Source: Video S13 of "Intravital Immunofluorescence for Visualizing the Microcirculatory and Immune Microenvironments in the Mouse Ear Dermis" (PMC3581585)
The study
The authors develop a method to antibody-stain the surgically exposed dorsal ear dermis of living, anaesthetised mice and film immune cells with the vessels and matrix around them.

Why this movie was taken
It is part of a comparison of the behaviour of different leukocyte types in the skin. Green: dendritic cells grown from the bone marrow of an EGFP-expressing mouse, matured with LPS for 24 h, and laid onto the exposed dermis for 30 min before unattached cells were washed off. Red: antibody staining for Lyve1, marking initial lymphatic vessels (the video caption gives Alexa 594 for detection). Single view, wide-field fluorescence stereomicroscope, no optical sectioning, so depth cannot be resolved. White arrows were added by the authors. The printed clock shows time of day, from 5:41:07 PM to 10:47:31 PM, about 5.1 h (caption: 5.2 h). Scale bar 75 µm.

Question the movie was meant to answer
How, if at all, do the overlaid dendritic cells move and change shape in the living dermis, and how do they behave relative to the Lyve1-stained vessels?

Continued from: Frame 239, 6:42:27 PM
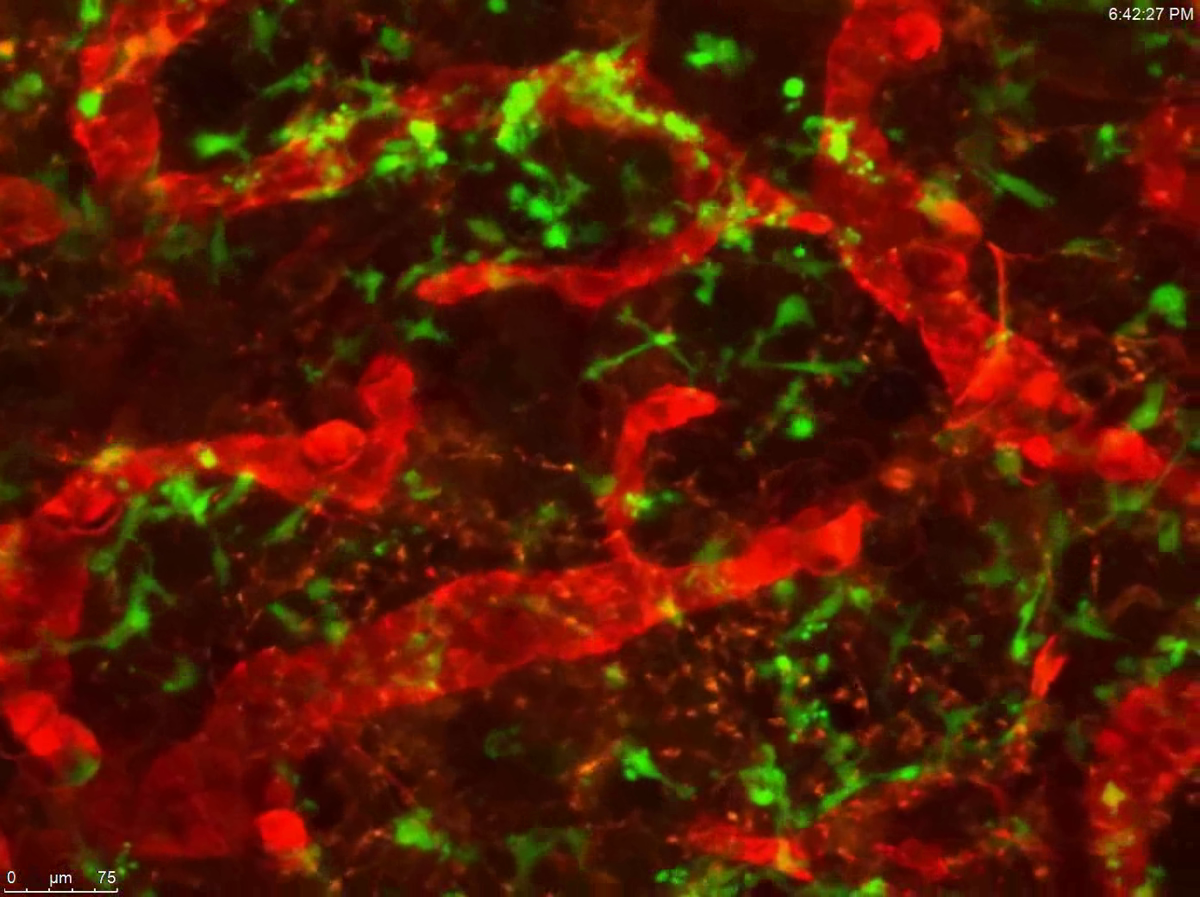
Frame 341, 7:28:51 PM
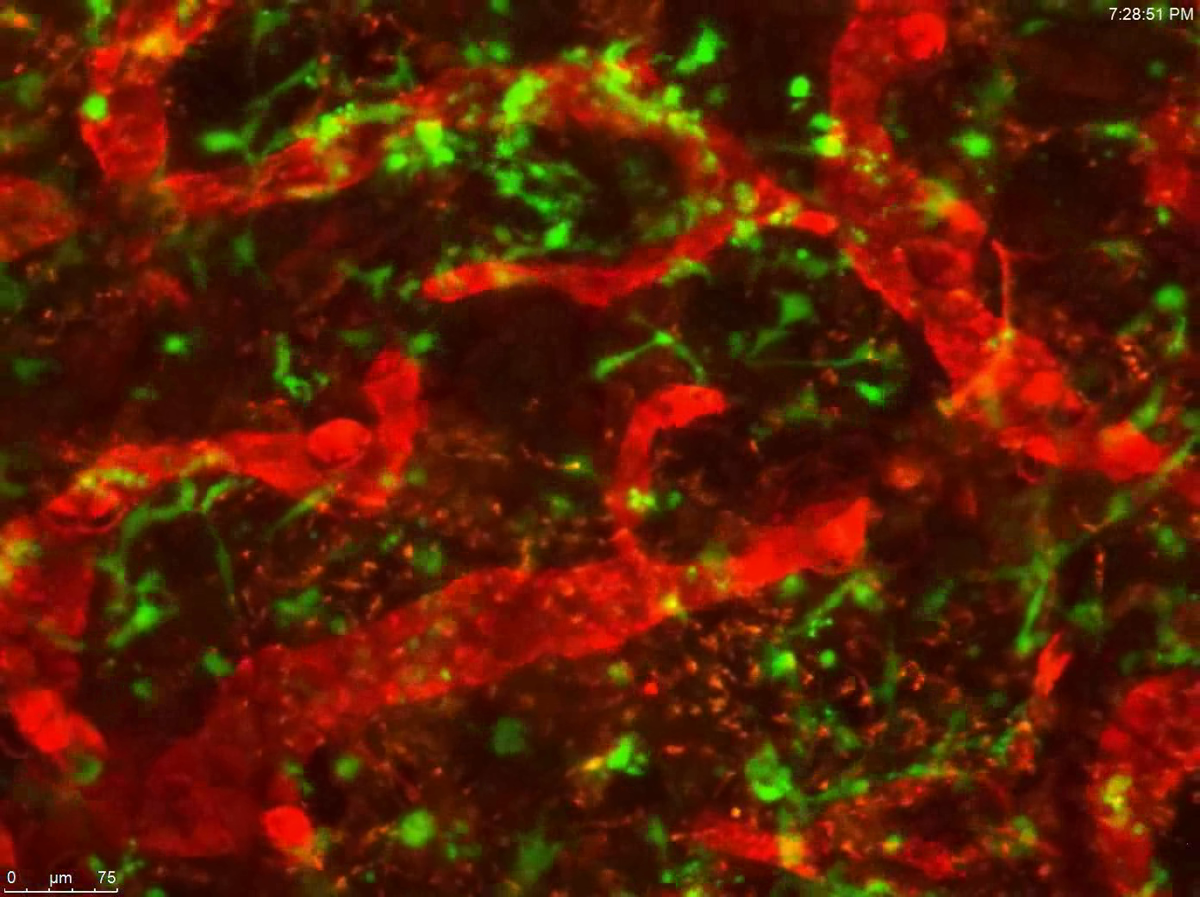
The dendritic cell that rounded up beyond the tip of the curved capillary now crawls, so contraction was a step toward movement and not death. It ends about 45–50 µm away, nearer the large vessel, but travels in bursts: roughly 25–30 µm in 6 min around 7:00 PM (about 5 µm/min), slow or reshaping in between. This stop-and-go path fits amoeboid crawling with intermittent adhesion. It stays in the matrix without contacting the lymphatic.

On the left lymphatic, cells cross the vessel from side to side. The cell that had slid along it stretches to the lower margin by 6:58 PM and merges in outline with a neighbour. From there a streak spans the tube by 7:04 PM, and in the following images two elongated bodies emerge at the opposite margin and move into the matrix. This fits crawling over or beneath the tube, or passing through it, better than drainage along it.

Elsewhere the crossed arms and teardrop cell persist, and beside the left lymphatic a process stretches into a thin strand about 60–70 µm long. Across the large vessel, a spindle appears to shorten into a ball, while a lobed cell below the narrow branch shifts about 15 µm and seems to flatten along that vessel's margin.

The clock jumps about 23 min after 7:05 PM and then advances only seconds between images that differ as much as those 40 s apart, so times after the jump are unreliable.

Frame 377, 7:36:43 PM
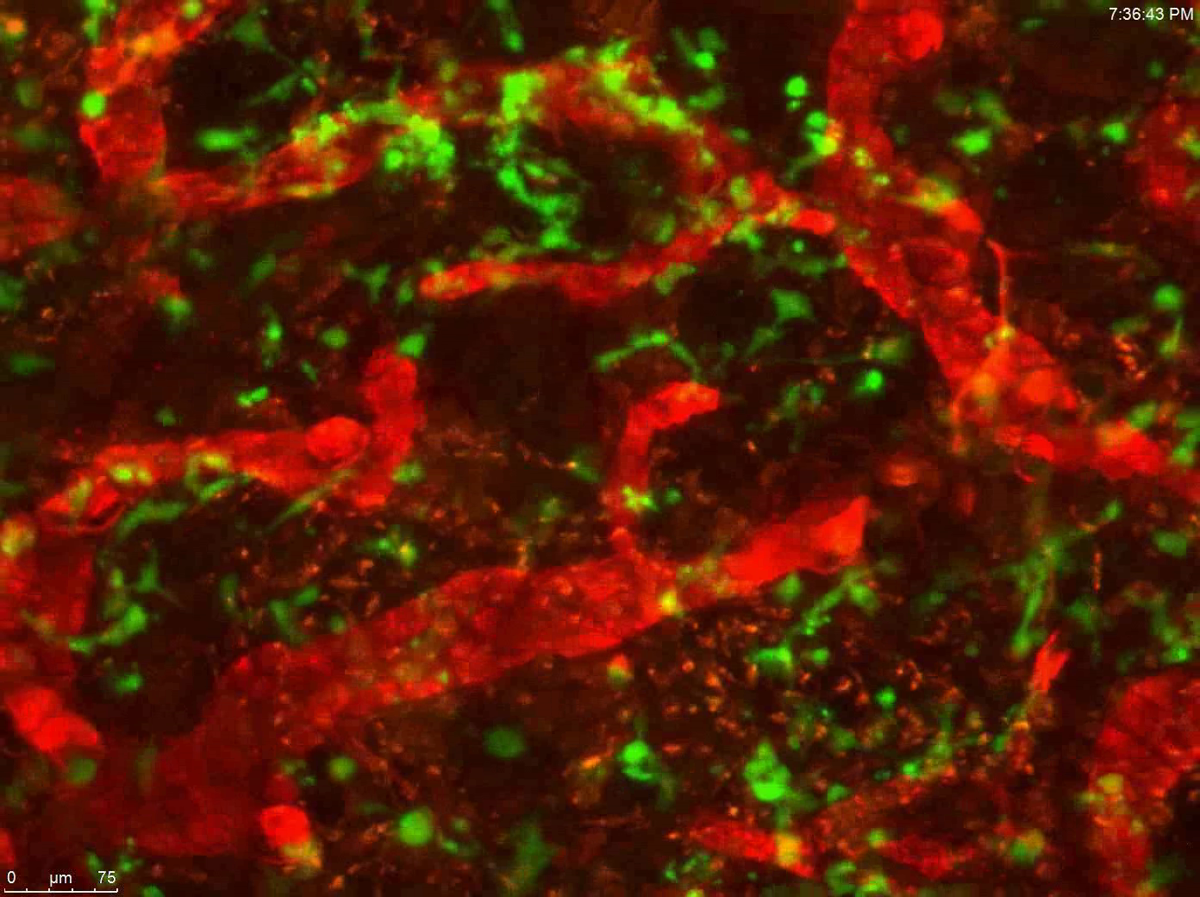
The dendritic cells are remodelling without travelling far, and several give up their extensions. The crawler near the large vessel stays in the same small area, its body wobbling back and forth by about 10–15 µm as it turns from wedge to compact ball. It has paused but is still contracting, which fits its stop-and-go pattern. Beside the left lymphatic, the thin strand is no longer seen and the branched cells end as shorter spindles, consistent with released adhesions. In the lower tissue, a faint streak gives way early to a bright round cell that then holds its place; it may have rounded up or come into focus.

Anchoring persists elsewhere: the curved-capillary pair and the cell at the left lymphatic's blind tip stay put, with no visible entry.

In the first 4 s of printed time the crawler shifts about 13 µm, near 200 µm/min, too fast for crawling. The clock is still compressed there, so no speed should be taken from those images.

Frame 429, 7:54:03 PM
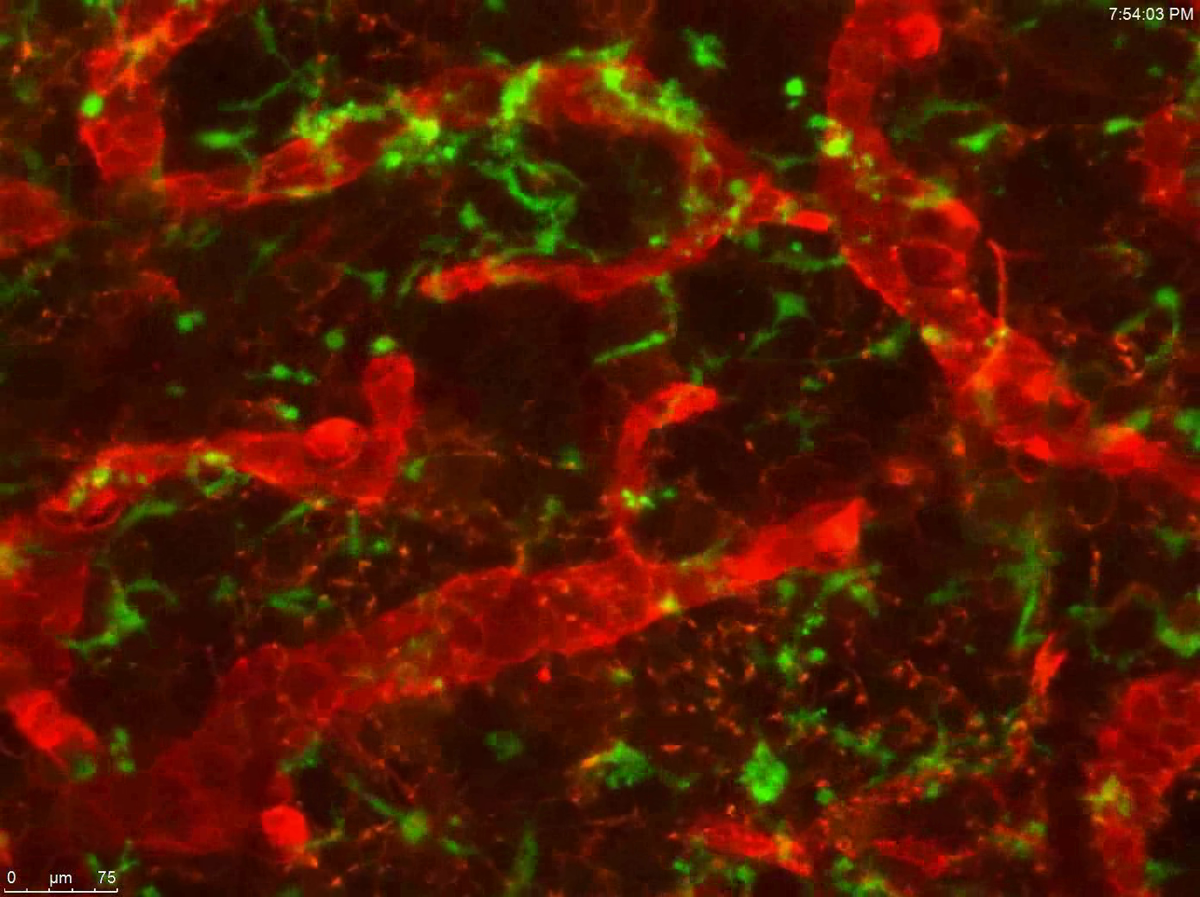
The crawling dendritic cell has now reached a lymphatic, the clearest approach so far. It first moves against an anchored cell at the end of the pocket's long process and stays there from about 7:41 to 7:48 PM. It then stretches into an angular body and covers 25–30 µm in about 2 min, reaching the large vessel's margin by 7:50 PM. It ends about 50 µm from its start, overlapping that margin. The whole path averages about 3 µm/min, but the last hop exceeds 10 µm/min, so pauses set the average. A CCL21 gradient could be guiding it, but fibre alignment or chance could too. It dims at the wall, so it could be flattening, entering or leaving focus.

The cell at the left lymphatic's blind tip moves onto the cap at about 7:38 PM, overlies it until about 7:42 PM, then backs to the outer edge and creeps around it. Contact at a tip can therefore be brief and reversible. Signal also overlaps the curved capillary's tip from about 7:50 PM and is faint by the end. In the pocket, one crossed arm withdraws. A rounded cell in the lower tissue spreads into an irregular, process-bearing form, showing that rounding is reversible. The abrupt sharpening of many processes at the end is probably focus.

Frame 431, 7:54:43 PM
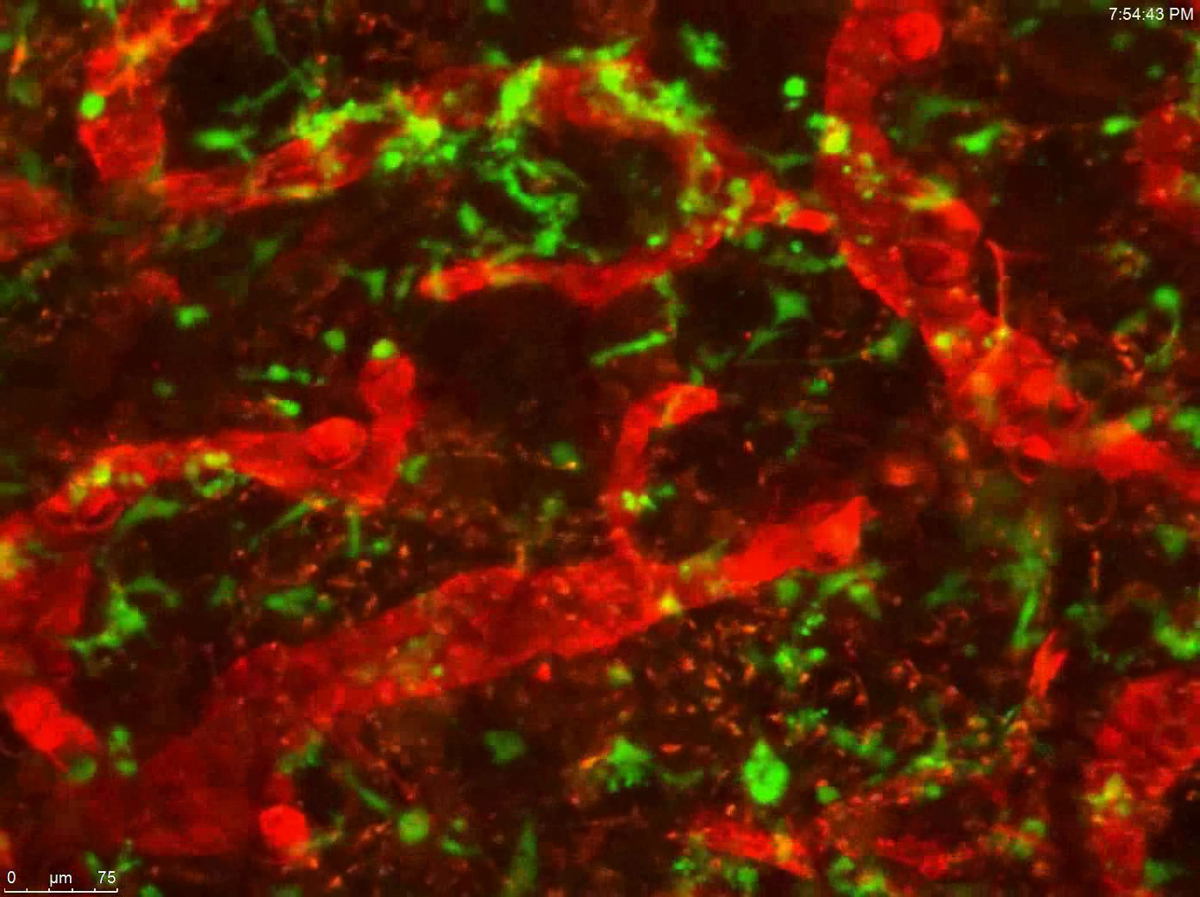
Two dendritic cells shift further onto lymphatic walls within these 40 s, while most of the others hold their positions. The crawler at the large vessel moves about 10 µm inward, so its compact body now lies within the Lyve1-positive outline. That is near 15 µm/min, at the fast end for these cells, and fits a short contraction-driven hop over, under or into the wall. The cell at the left lymphatic's blind tip remains round and overlaps the cap slightly more, by only a few µm; slight tissue movement may add to this, and overlap is not entry.

Elsewhere adhesion looks steady. The looped and branched processes between the upper vessels and the straight rod-like cell below them keep the same form, and the curved-capillary pair stays at its margin. Their survival across the abrupt sharpening just before means these are lasting extensions, not products of that focus change.

Faint EGFP signal overlies the curved capillary's tip, perhaps a thin process, so contact there continues.

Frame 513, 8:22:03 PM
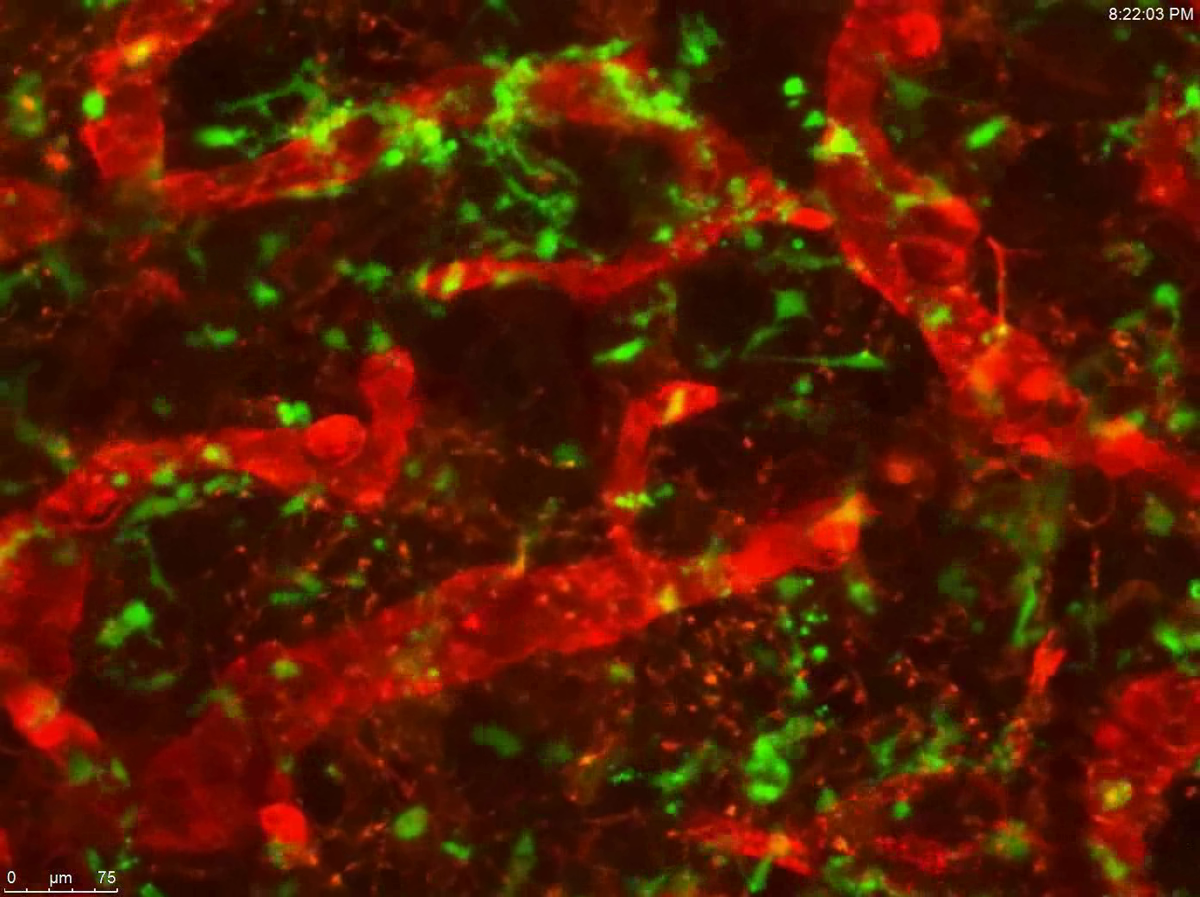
Several dendritic cells are now engaging lymphatics, four of them at blind ends, where these vessels collect from the tissue. EGFP signal brightens on the curved capillary's tip from about 7:57 PM and remains. Late on, a cell at the outer edge of the closed end of the wide vessel that the curved capillary joins spreads over it (8:09 to 8:14 PM), and signal appears on the narrow upper branch's tip at 8:18 PM. Local CCL21 could draw and hold them, but overlap fits lying on the wall as well as entry.

The crawler stays with its vessel. It moves over the wall, draws out along the margin around 8:06 PM, then from about 8:10 PM rests as a compact body just inside the margin, probably adhering to endothelium.

The left lymphatic shows why caution is needed. Its cap cell lies over the vessel from about 7:57 to 8:04 PM, then is outside again and spreads there. Signal also crosses the bulge between 8:03 and 8:11 PM, emerges into the matrix by 8:14 PM, and a cell there draws together with a neighbour.

Other cells stay in the matrix: one near the crossed arms now has a compact body trailing a straight process, about 80–90 µm overall, probably along a fibre.

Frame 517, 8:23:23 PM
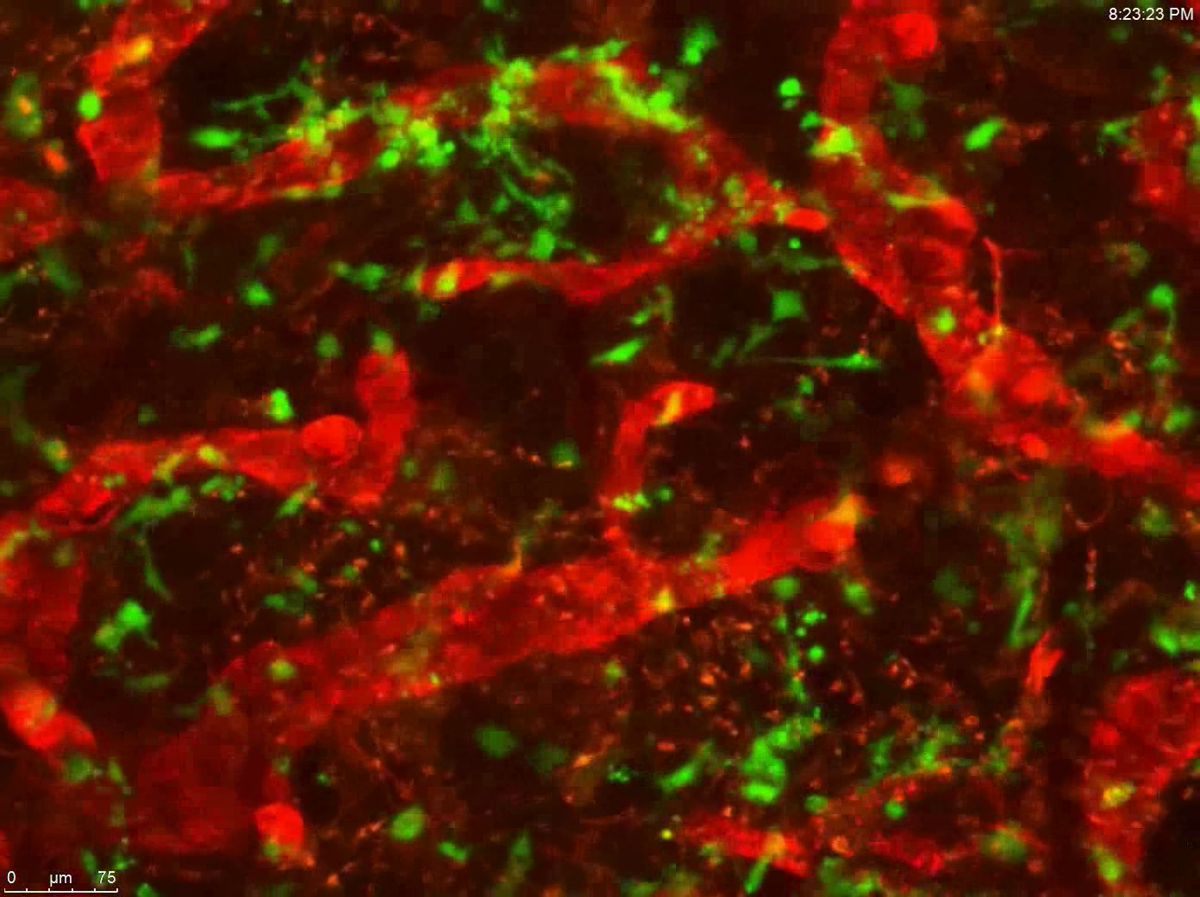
Dendritic cells near the lymphatics are changing shape faster than they travel. The two-lobed cell or touching pair at the bulge of the left lymphatic, where two cells had drawn together, gathers into one upright, irregular body within 80 s. It ends only about 5–10 µm further from the bulge after allowing for the shared tissue shift. This fits cortical contraction with renewed protrusion, and shows that closeness to a vessel need not lead inward.

The crawler, already resting over the wall of the large vessel, gathers from an irregular, spread outline into a compact spot a few µm further from the margin. This is probably contraction of an adherent cell more than fresh entry. In the lower tissue, the large lobed cell or cluster opens into separate lobes.

Signal at the three blind tips persists, suggesting more than momentary contact, while the long-tailed matrix cell holds its form, so its adhesions probably outlast this interval.

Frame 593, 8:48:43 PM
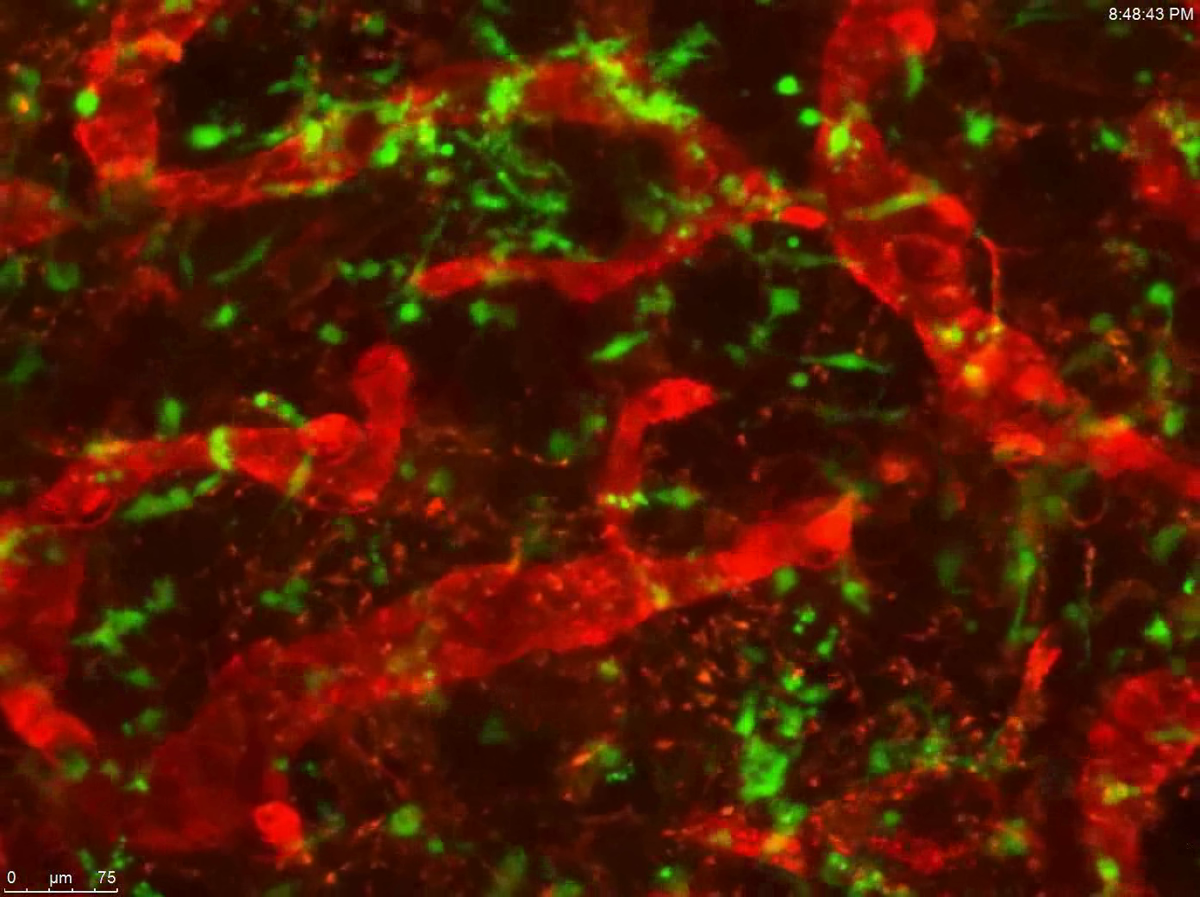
Dendritic cells now show opposite outcomes at the lymphatics: some let go of the blind tips, while others stay on vessel walls. Release is seen at the narrow branch, where the body over the tip slips off its edge between about 8:33 and 8:40 PM and then lies in the nearby matrix. Signal also clears from the left cap by about 8:31 PM and leaves the curved capillary's tip soon afterwards. At the closed end of the wide vessel it dims slowly without clearing, so that contact may continue or the cell may be sinking out of focus.

On the left lymphatic, EGFP first strung along the near wall gathers by about 8:40 PM into a bright body, then ends as a band roughly 25–30 µm long reaching across the tube. Contraction followed by spreading over the endothelium would explain this, as would squeezing through it. A bright spot also appears briefly on the bulge at 8:37 PM and is at its outer edge by 8:39 PM.

The crawler reaches out over the margin of the large vessel at about 8:31–8:37 PM, then draws back onto the wall, so it probes outward while staying attached. The long-tailed matrix cell shortens to a spindle, so its adhesions also released.

